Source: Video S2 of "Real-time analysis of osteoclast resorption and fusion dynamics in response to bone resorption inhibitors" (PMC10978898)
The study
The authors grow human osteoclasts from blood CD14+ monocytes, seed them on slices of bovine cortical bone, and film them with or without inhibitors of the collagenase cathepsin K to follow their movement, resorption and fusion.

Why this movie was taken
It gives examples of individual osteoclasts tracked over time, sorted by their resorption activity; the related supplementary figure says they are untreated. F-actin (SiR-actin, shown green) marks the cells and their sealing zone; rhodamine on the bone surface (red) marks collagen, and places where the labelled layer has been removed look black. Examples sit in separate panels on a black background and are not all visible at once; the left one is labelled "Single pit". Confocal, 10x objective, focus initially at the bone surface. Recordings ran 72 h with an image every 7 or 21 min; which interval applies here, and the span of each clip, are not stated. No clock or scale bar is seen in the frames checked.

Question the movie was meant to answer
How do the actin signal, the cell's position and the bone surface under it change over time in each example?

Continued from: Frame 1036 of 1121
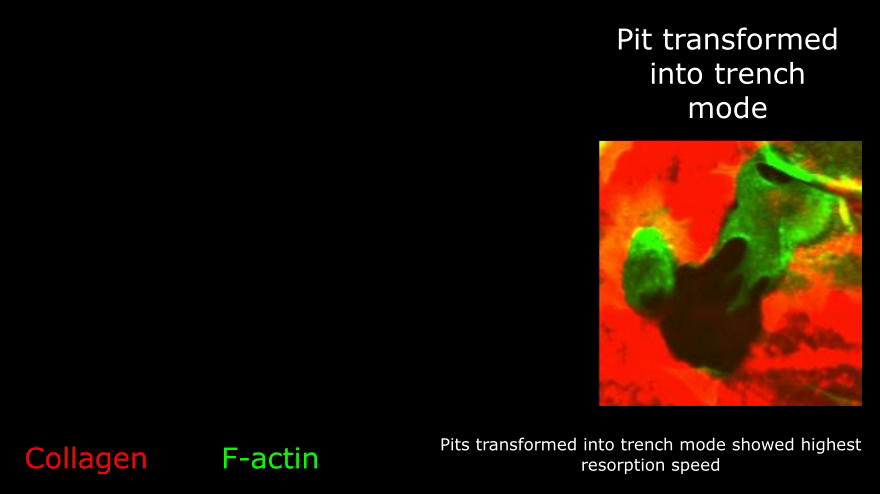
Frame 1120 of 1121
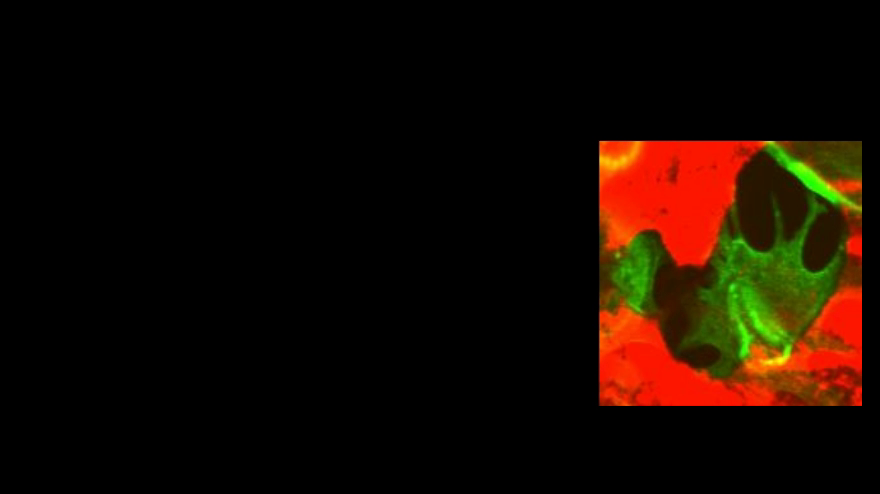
The trenching osteoclast turns back on itself and keeps resorbing. Its actin crescent swings away from the corner osteoclast and sweeps toward the streaks, and the labelled bone between the trench's two arms steadily disappears. By the end, two dense actin bands flank a narrow strip of low-collagen surface, with a thin actin rim over still-labelled bone at the leading tip. This is probably an elongated sealing zone finishing off the bone left between the arms. A weak haze of collagen label stays beneath and just behind the crescent but is gone from the floor exposed farther back, so clearance probably finishes after the front has passed, or the cell holds labelled fragments there.

The cell withdraws from its former front, where gaps open between thin actin strands and expose dark floor. It also spreads back over the older trench, so its body can re-cover eroded bone while the crescent works elsewhere. The corner osteoclast keeps its thick edge and the gap widens, so no fusion is visible; contact may have helped redirect the cell, though timing alone cannot prove it.

The cell in the first pit starts to dig as well. Its ring-like outline becomes a broad actin band facing outward, and the low-collagen area extends steadily through that wall of the pit until it reaches the edge of the view. Such steady, one-way growth is unlike the brief shadows of passing cells, so a second osteoclast is probably carving its own trench from the inherited pit.

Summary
Osteoclasts clamp onto bone with dense F-actin contacts. From other work, they dissolve mineral with acid and cut collagen with cathepsin K inside the sealed space. Three examples play in turn; there is no clock, so times are frame numbers.

In the single-pit clip (37–397), an actin ring fills inward, collagen is lost from the centre outward, and the cell leaves a round pit by frame 175. An irregular pit appears nearby, and a later visitor makes it roughly half again as large (253–289). Two more excavations form: a small hollow left by a travelling cell (by 229), and one that keeps growing beside a faint actin ring at the margin (359–397).

In the pits-in-series clip (400–757), cells mostly explore until about frame 650. One then clears collagen at three separate sites in turn (about 655, 685 and 715), ending with dense actin discs on the first and third.

In the trench clip (760–1120), a pit forms and an actin crescent leads continuous erosion away from it. The trench turns toward a neighbouring osteoclast by frame 1036, then doubles back, removing the bone between its arms by 1120. A second osteoclast settles in the first pit and erodes outward from it (about 1050–1120).

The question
The movie answers it well for place and order. In the single pit, actin condenses in place, collagen disappears beneath it, and the cell departs leaving a stable pit (37–175; still sharp at 385). In the series, the cell shifts between sites, and bone between them keeps its label under equally dense actin, so the three losses are real; the second pit and a rim of the first are seen uncovered. The trench is clearest: a dense crescent stays at the front while the cell moves, the cleared area grows steadily, and the surface behind is continuous with the first pit (898–1120). Passing cells and focus shifts also dim collagen, but briefly and reversibly. Without timing or scale, rates in real units cannot be measured.

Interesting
First, actin density does not predict collagen loss. A travelling dense disc (175–244) and later spots at the irregular pit (325–337) leave collagen intact in most places, while a faint ring at the margin steadily removes it (385–397). Osteoclasts may abandon many attachments before secreting. I am confident of the mismatch, less of its cause; a pH-sensitive probe on bone with live actin imaging would show which contacts acidify.

Second, two actin discs coexist in what appears to be one osteoclast (736–757), one of them back on its first pit. Collagen is already gone there, so deeper digging would be invisible: in other work the dye reached only about 6 µm into bone (PMC5482982). The cell may run two resorbing sites at once, or one disc may merely line an older pit. My confidence is low to moderate; z-stacks and a ruffled-border marker such as V-ATPase would separate these.

Third, existing cavities seem to invite new resorption. A visitor enlarges the irregular pit, and a second osteoclast digs outward from the first pit of the trench. Exposed cavity walls may be easier to erode, or these cells may only have happened to settle there. The trenching cell's turn at its neighbour without visible fusion (1005–1120) could likewise reflect contact, or simply the leftover bone and cavity wall. My confidence is low with so few examples; compare how often osteoclasts start digging at old pits and on intact bone, and turning angles with and without contact.

